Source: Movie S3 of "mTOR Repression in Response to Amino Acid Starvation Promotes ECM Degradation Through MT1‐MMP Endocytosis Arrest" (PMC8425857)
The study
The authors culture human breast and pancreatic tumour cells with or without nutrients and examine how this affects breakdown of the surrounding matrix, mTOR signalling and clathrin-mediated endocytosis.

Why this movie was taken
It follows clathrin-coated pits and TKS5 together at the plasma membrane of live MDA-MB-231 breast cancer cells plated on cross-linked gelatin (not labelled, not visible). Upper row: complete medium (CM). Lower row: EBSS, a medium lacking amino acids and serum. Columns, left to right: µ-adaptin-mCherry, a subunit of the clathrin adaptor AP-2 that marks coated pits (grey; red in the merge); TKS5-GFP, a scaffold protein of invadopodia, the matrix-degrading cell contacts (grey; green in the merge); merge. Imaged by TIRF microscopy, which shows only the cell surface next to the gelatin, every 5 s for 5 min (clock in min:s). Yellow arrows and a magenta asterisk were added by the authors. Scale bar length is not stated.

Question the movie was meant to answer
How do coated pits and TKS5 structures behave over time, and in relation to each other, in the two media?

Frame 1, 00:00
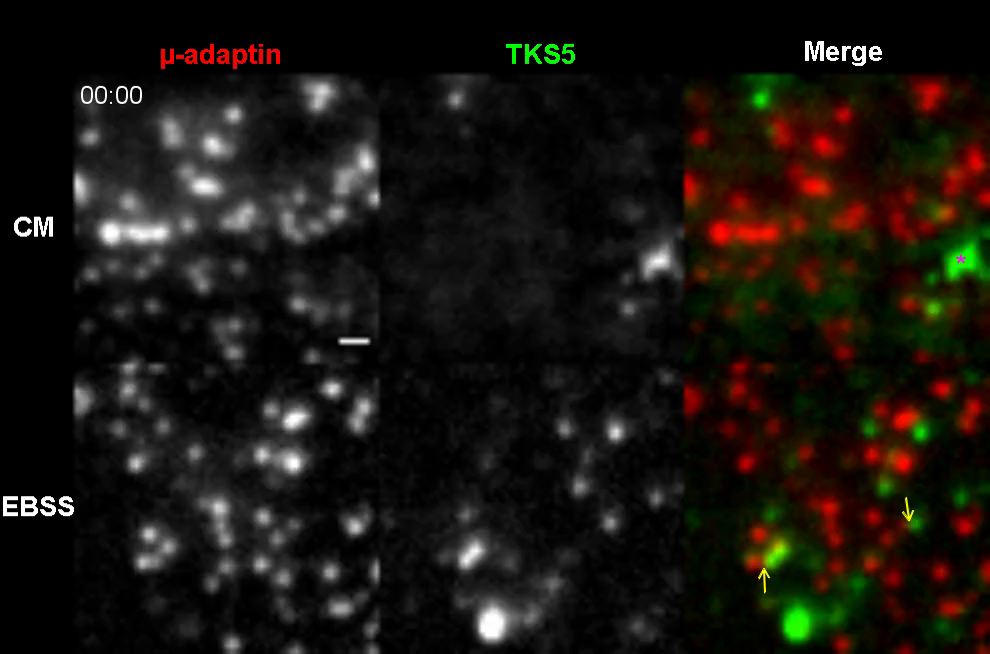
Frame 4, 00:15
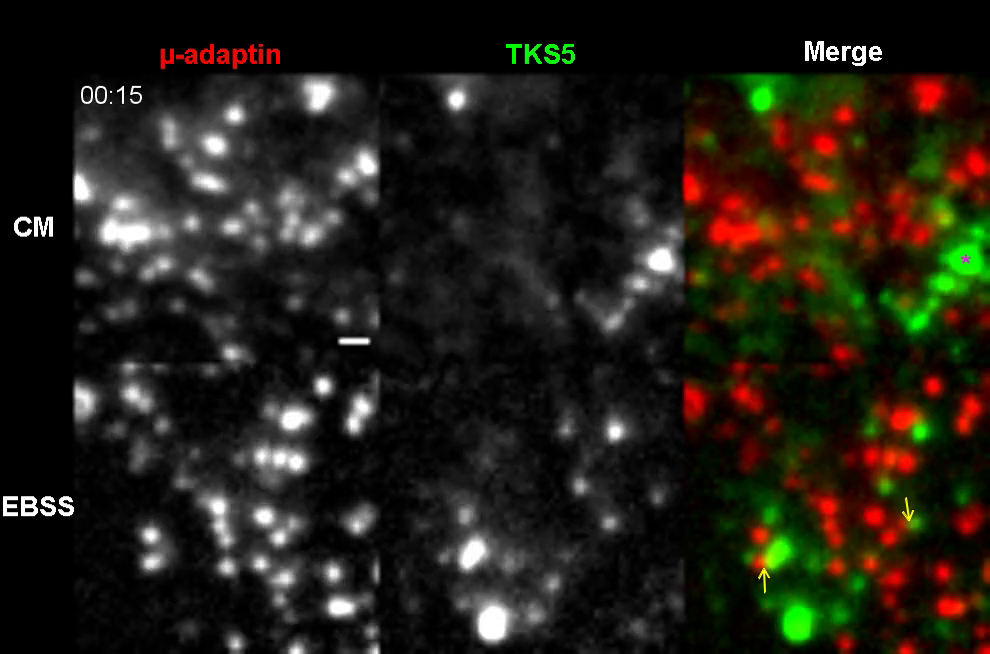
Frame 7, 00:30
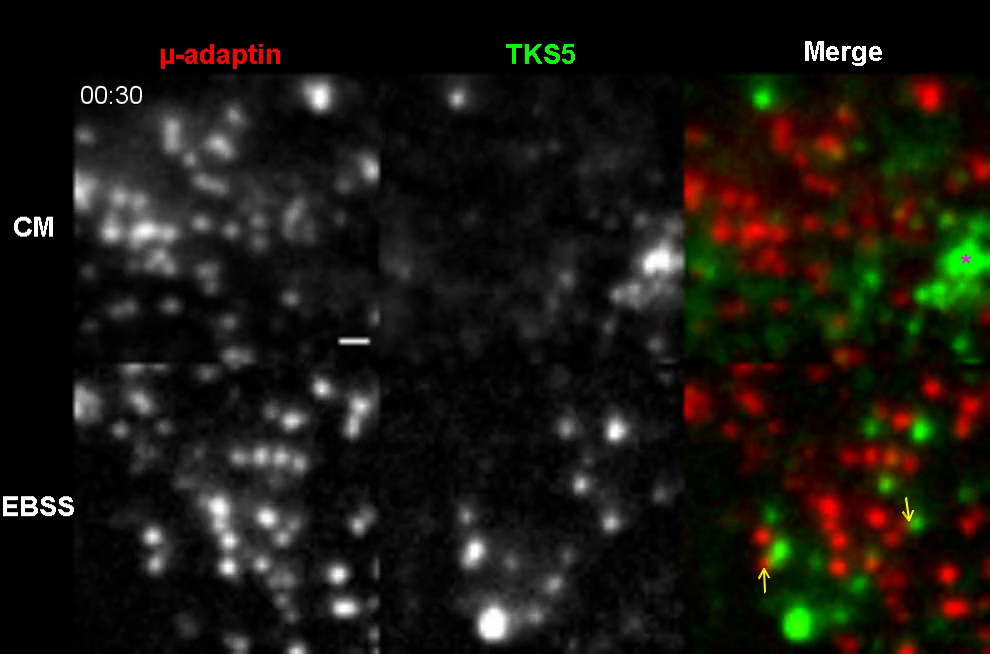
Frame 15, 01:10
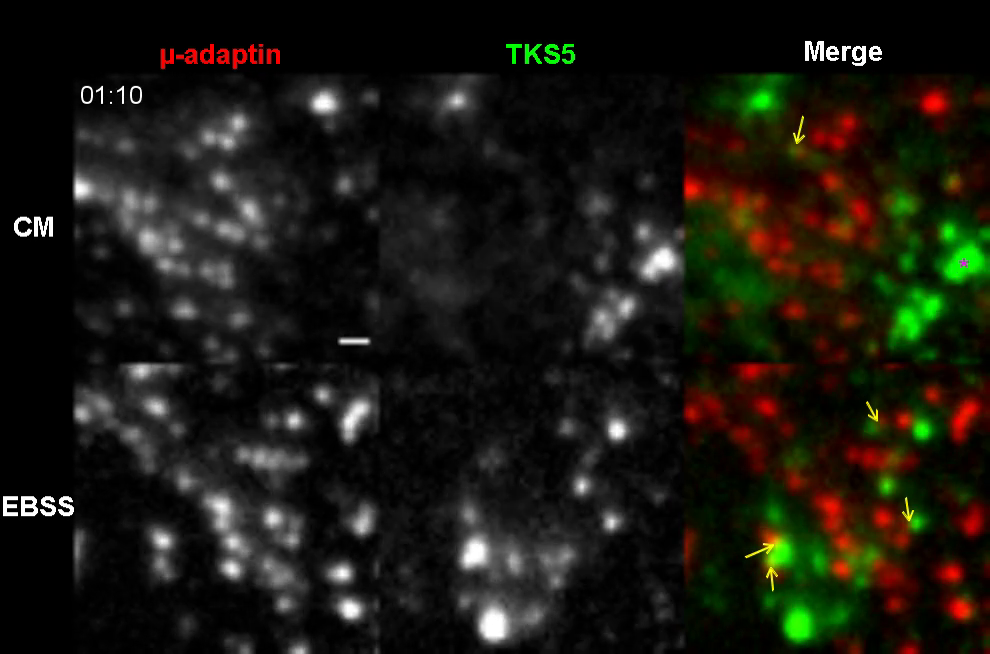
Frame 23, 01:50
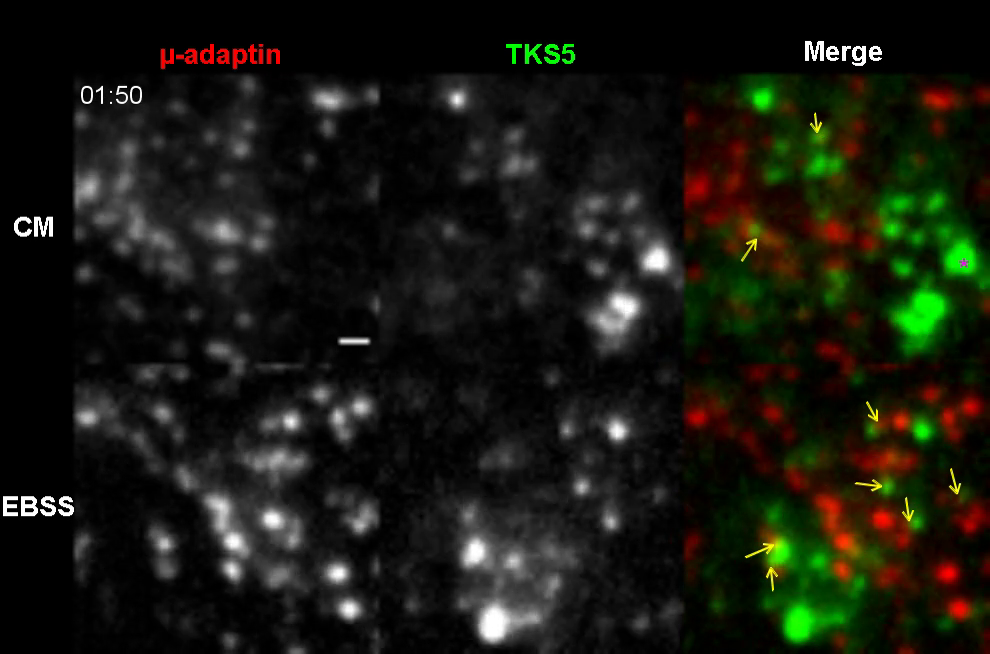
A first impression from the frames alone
Nutrient-deprived cell keeps AP-2 sites beside anchored TKS5 for minutes, whereas fed-cell overlaps last tens of seconds. Seen: the left TKS5 spot borders the same AP-2 pair or patch from about 01:10 to 05:00. Other arrowed TKS5 spots also keep AP-2 neighbours for minutes. In the fed cell arrowed overlaps come and go. Established: ordinary coated pits usually finish within a minute or two. Inference: starvation may produce long-lived coats that dock at TKS5 sites, possibly a different way to hold or recycle protease at the matrix. The shifted-map comparison in the notes gives similar contact numbers, so chance proximity of two stable patterns is not excluded.

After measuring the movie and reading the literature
Long AP-2/TKS5 contacts in starvation: already reported
In one starved breast cancer cell, 1 of 25 tracked TKS5 spots keeps an endocytic coat close beside it for almost five minutes, as the authors already report; but coats all over that cell are long-lived and mismatched maps give equally long contacts, so this movie does not show that TKS5 holds the coats.

Do endocytic coats fasten themselves to TKS5 spots when breast cancer cells are starved? The tests that claim needs came out against it or could not be run. AP-2 sites near TKS5 did not outlive those far away (median 35 vs 95 s, p=0.08). Close contacts were no longer than in shifted or flipped maps (33 vs 54+/-14 s). More cells, a protease marker and depletion are not available.

What is seen is narrower. In one starved cell, 1 of 25 TKS5 tracks keeps an AP-2 site within 20 px for 285 s, frames 5-61; its second AP-2 neighbour is lost after frame 39. No other spot exceeds 100 s at that distance, and most arrowed spots have neighbours standing off by one to two spot widths. In the fed cell contacts last a median 15 s and at most 55 s, over 46 touching tracks. So the contrast is real in this region, though it rests on one site.

Its likely reason is general stability. After two minutes the AP-2 image correlates 0.71 with itself in the starved cell and 0.27 in the fed one; TKS5 0.84 and 0.34. Thirteen of 65 AP-2 tracks span the movie when starved, none of 140 when fed. Two frozen, crowded patterns give long-lasting neighbours: 65% of mismatched maps hold a run as long as the left spot's.

Some results point the other way. The lasting AP-2 site moved from 29 to 9 px from its TKS5 spot. Pairs starting within 35 px kept their spacing better than mismatched pairs (-1.4 vs +2.8 px, n=23, p=0.013; 0.02-0.05 in variants). Neighbouring AP-2 sites keep absolute spacing about as well, so shared membrane or matrix cohesion could explain it. A side-by-side excess was borderline (p=0.055). The contact test misses three planted pairs. A few tethered sites therefore remain possible.

The paper already states the finding. The movie legend contrasts transient with long-lasting TKS5-CCP interaction; Fig 4h gives about twofold more stable pits and Fig 4i kymographs. Fig S4 tests AP-2 against gelatin holes, not TKS5. The nearest outside paper opened, PMC6148028, describes long-lived integrin-held AP-2 plaques, and mostly dynamic coats in MDA-MB-231.

Verdict: already in the source; long-lived coats supported, docking at TKS5 and protease holding untested or unsupported here. All that is added is a control from one region.

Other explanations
1. AP-2 docks at, or is tethered beside, TKS5 (authors' 'interaction'). For: left site approaches 29 to 9 px and stays, tighter pair spacing, ring excess p=0.055. Against: 1 of 25 close long contacts; no excess contact, no lifetime gain; approaches of 10 px or more are 1-2 pairs vs 1.2-1.4 expected. About 15%.
2. Both anchored to a common matrix or cortical feature, or moving with the same local membrane. Fits the spacing result and equal AP-2/AP-2 cohesion; gelatin is invisible, untested. About 13%.
3. Optical or display artefact: bleed-through, offset. Against: checks. About 2%.
Author selection of crop and arrows adds to the impression under every rival.

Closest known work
PMC8425857 (source, opened): same observation and interpretation; what is left here is only the TKS5-versus-AP-2 mismatch and distance-lifetime control, one region.
PMC6148028 (passages opened), nearest outside paper: long-lived AP-2 plaques from frustrated endocytosis via integrin alpha-v-beta-5 on stiff substrates in HeLa and others; MDA-MB-231 has mostly dynamic structures and low alpha-v-beta-5. Same: long-lived AP-2 structures, TrackMate lifetimes with a 5 min cut-off. Differs: no TKS5 or amino-acid starvation comparison in the passages seen.
PMC8195739 (passages opened): MT1-MMP, NME1 and dynamin-2 at clathrin-coated vesicles; no TKS5 timing seen.
PMC6814785 (one passage): coated pits pinching collagen beside invadopodia in a fixed electron micrograph.
PMC5511353, PMC2731173 (abstract openings only): clathrin plaques vs pits.

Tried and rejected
Longer AP-2 life beside TKS5: not found at nine settings nor against mismatched maps. Excess contact at 10, 14, 20, 26 px: not found. More AP-2 sites approaching TKS5 by 10 px or more: not found (1-2 vs 1.2-1.4). AP-2 slower near TKS5: not significant (10.1 vs 14.6 px net, p=0.26). Constant channel offset: not seen. Held spacing and side-by-side ring: suggestive, post hoc, kept as counter-evidence. Full-length CM tracks: at the mid threshold these were the scale bar.
Not possible here: more cells, MT1-MMP, dynamin, mTOR inhibition, depletion.

